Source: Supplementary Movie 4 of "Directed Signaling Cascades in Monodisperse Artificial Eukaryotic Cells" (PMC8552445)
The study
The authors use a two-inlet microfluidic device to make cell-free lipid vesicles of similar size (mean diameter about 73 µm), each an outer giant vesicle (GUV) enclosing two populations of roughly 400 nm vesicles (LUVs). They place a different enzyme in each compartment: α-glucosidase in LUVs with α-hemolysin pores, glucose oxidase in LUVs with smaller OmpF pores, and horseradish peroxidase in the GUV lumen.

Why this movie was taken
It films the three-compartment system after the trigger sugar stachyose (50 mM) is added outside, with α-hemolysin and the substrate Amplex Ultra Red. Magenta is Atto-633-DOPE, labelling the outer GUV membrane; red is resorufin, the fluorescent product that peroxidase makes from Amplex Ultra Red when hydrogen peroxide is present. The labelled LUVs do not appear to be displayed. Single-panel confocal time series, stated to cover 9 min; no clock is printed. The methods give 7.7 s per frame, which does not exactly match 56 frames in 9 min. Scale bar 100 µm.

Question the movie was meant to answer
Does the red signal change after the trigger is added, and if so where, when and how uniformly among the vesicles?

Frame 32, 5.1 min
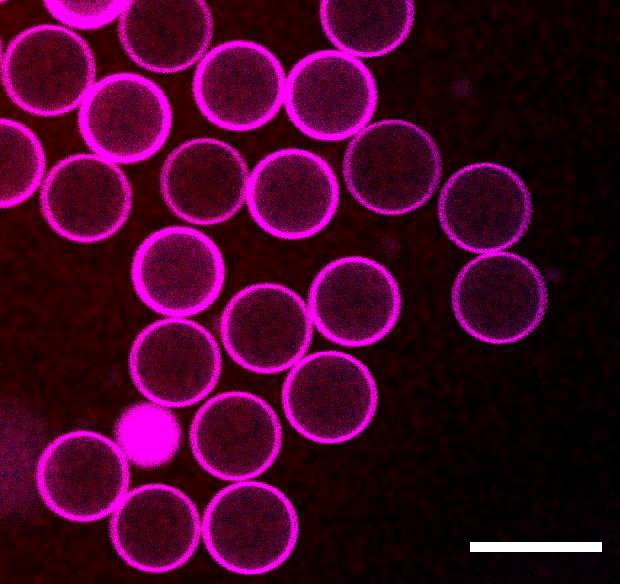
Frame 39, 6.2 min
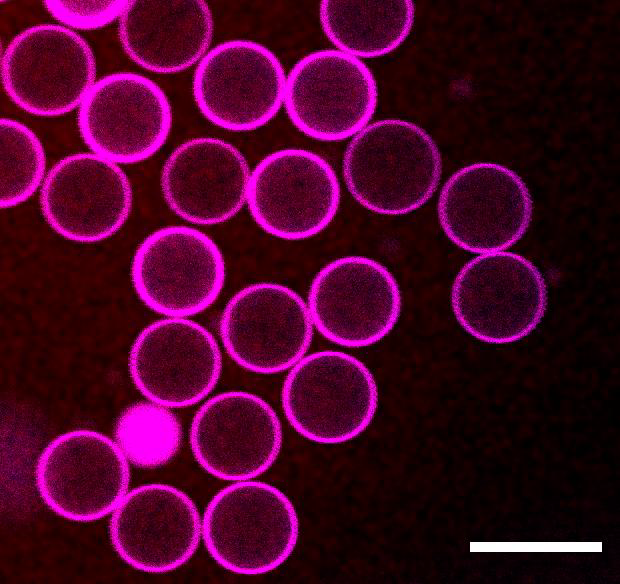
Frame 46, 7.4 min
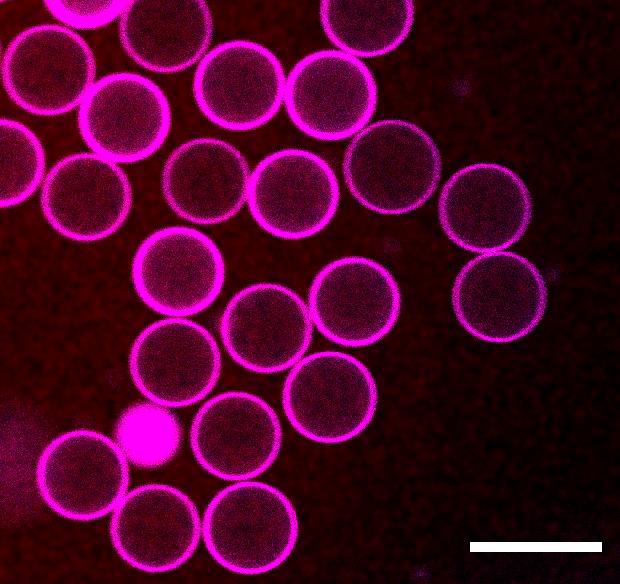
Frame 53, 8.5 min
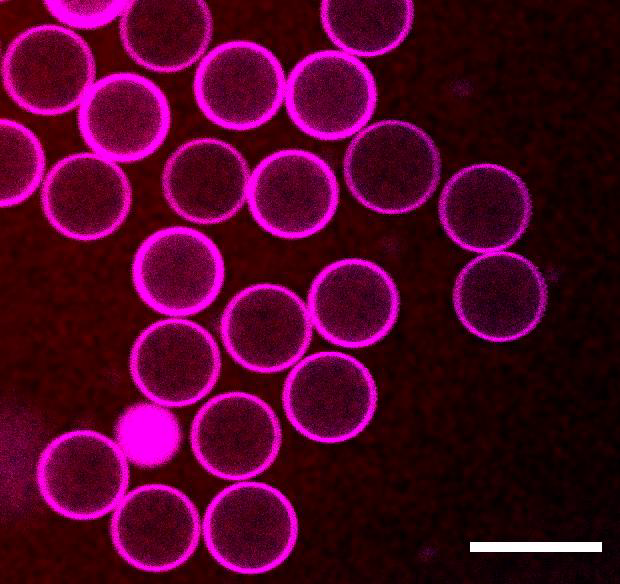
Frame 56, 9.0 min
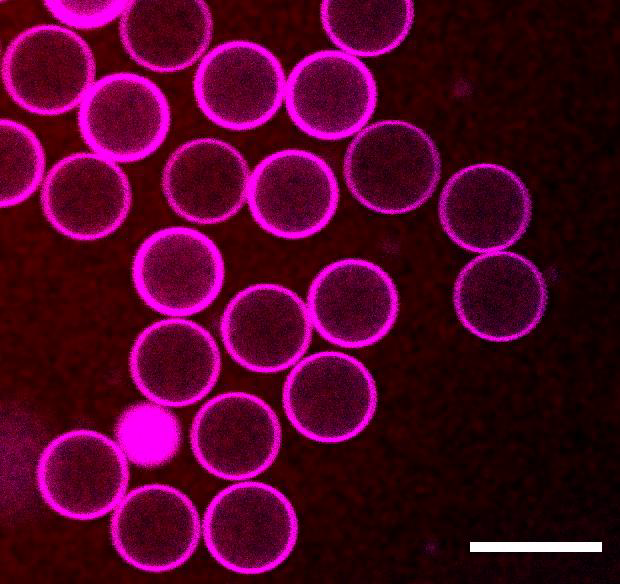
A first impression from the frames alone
Medium overtakes the lumens and stays slightly brighter while signal is still rising, which simple leakage from lumens cannot produce. Seen: lumens lead the medium early, draw level at about 5 min on the crowded side, and then the medium is slightly brighter to the end. Established: a freely diffusing product made only inside vesicles can equalise with the medium but not exceed the lumen as free concentration. Inference: either the lumen reports less dye than it holds per free volume (space or light taken by packed inner vesicles, or local chemistry that dims resorufin), or some resorufin is made outside by unencapsulated peroxidase meeting leaked peroxide, or dye arrives from vesicles out of view. The vesicles sit as a sparse layer, so filling the medium to lumen level also needs far more dye than the lumens hold at once. If exclusion is the cause, the final ratio would measure inner-vesicle crowding in each artificial cell.

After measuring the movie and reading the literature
Dye outside artificial cells overtakes dye inside
In one film of artificial cells the red product first brightens inside the cells, but after about five minutes the liquid around most of the 20 measured cells becomes slightly brighter than their interiors; why is untested, with dye made outside the cells a leading but unproven possibility.

What could not be tested comes first: no movie or supplement measures the medium's enzyme activity, adds catalase outside, or follows resorufin through alpha-hemolysin-treated membranes. The cause below is an inference from one field of 20 vesicles.

These artificial cells are meant to make red resorufin inside, where peroxidase is enclosed. The first reader saw the medium finish slightly brighter than the interiors. The pixels agree. After removing the magenta membrane signal, lumens lead by 4.2 counts at frames 15-18 (0/20 below medium), draw level around frames 27-36, and end 5.3 counts below (20/20). Using only adjacent medium, 18/20 end below and two end above. The method itself reads 0.975 in empty medium, so the real deficit is about 5-10%.

Some evidence cuts against it. Raw red remains higher in lumens. A screen colour merge would erase the deficit; three tests reject a full screen merge, but a small magenta-linked loss remains, and correcting for it leaves 18-19 of 20 below. Fig 3c's resorufin-only panel shows no obvious deficit.

Packed inner vesicles are an unlikely cause: they fill only about 1% of the lumen (my arithmetic), and brighter inner-vesicle signal goes with a smaller deficit (rho +0.59, confounded with position). In Fig 2b, vesicles without them also look dark (by eye).

The best argument for outside synthesis is a budget. The medium gains 1.97 counts per frame while lumens exceed it by only 3.15. Leakage would need an exchange half-time near 11 s. The authors quote 899 s for smaller vesicles, a 133-fold shortfall, but that includes slow fluid exchange; I read 100-400 s from their traces, still 15- to 59-fold short. Those vesicles had no alpha-hemolysin. With pores, fast leakage plus an optical dimming of lumens could explain everything, and the tight tracking of lumens with local medium (r = 0.98) fits that as well as a shared reagent gradient. Kinetic fits do not decide.

So the reader's observation stands, and 'simple leakage is not enough' is partly supported. The paper's figures show red medium, but I found no medium trace or wash control in the text read, and SI S3-S6, viewed, do not supply one. The nearest opened precedent, PMC8609574, reports vesicle contents in the external solution of similar preparations; the timed crossover and leak budget are what is added.

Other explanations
1. Fast pore-mediated exchange plus an apparent optical deficit in lumens (refraction/scattering, 20/0.40 objective): about 27%. For: r = 0.98 tracking; similar ratio left and right (0.916, 0.912, but only 2 on the right); constant 0.95 near-vesicle factor. Against: ratio still falling at the end, though fading lumen production could do that. Untested.
2. Dye arriving from vesicles or a source beyond the left edge, lumens lagging: about 12%. For: left-to-right gradient throughout; moderate exchange would leave such a lag. Against: by the gap, lumens lead early.
3. Display, merge or codec effect: about 8%. For: residual magenta-linked loss removes up to 4 points of the deficit. Against: a full screen merge fails three tests; 18-19 of 20 remain below medium after correction.
4. Lumen dye loss or quenching: about 6%. No evidence for or against; searches found nothing specific.
5. Exclusion by packed inner vesicles: about 2%. Enzyme concentrations imply about 1% LUV volume (my arithmetic). Deficit is smaller where green LUV signal is higher (rho +0.59, p = 0.006, confounded with y, rho +0.63). LUV-free vesicles in Fig 2b also look darker than medium (by eye).

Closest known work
Nearest opened outside the source: PMC8609574 (passages): octanol-assisted GUV preparations carry encapsulated dye and residues in the external solution unless purified. Same: contents outside the vesicles after microfluidic production. Different: HPTS dye, no enzyme, no resorufin, no lumen/medium crossover.
PMC8552445 (source, opened): red medium visible in figures and resorufin exchange in S6, crossover not discussed.
PMC7125153 (opened): communicating vesicles, no match for resorufin or peroxidase.
PMC6718592 (opened, passages), PMC4708625 (abstract): off-pathway conversion of Amplex probes by carboxylesterase, a different cause.
PMC9814093 (abstract only).
What is left as new: the timed crossover in 20 vesicles and the leak budget; the cause remains open.

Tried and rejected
Full screen merge (would cancel the deficit; fails), though a small magenta-linked residual remains. Global polynomials alone (placebo SD 4-15%), replaced by local planes with placebo and adjacent medium. Two-compartment fits: degenerate, do not decide. LUV exclusion: wrong sign. Near-vesicle medium dip as a dye sink: already present when lumens are brighter. A single 130-fold leak shortfall: widened to 15-133 after rereading Fig S6. Figure pixels are not available to scripts, so figure comparisons are by eye.

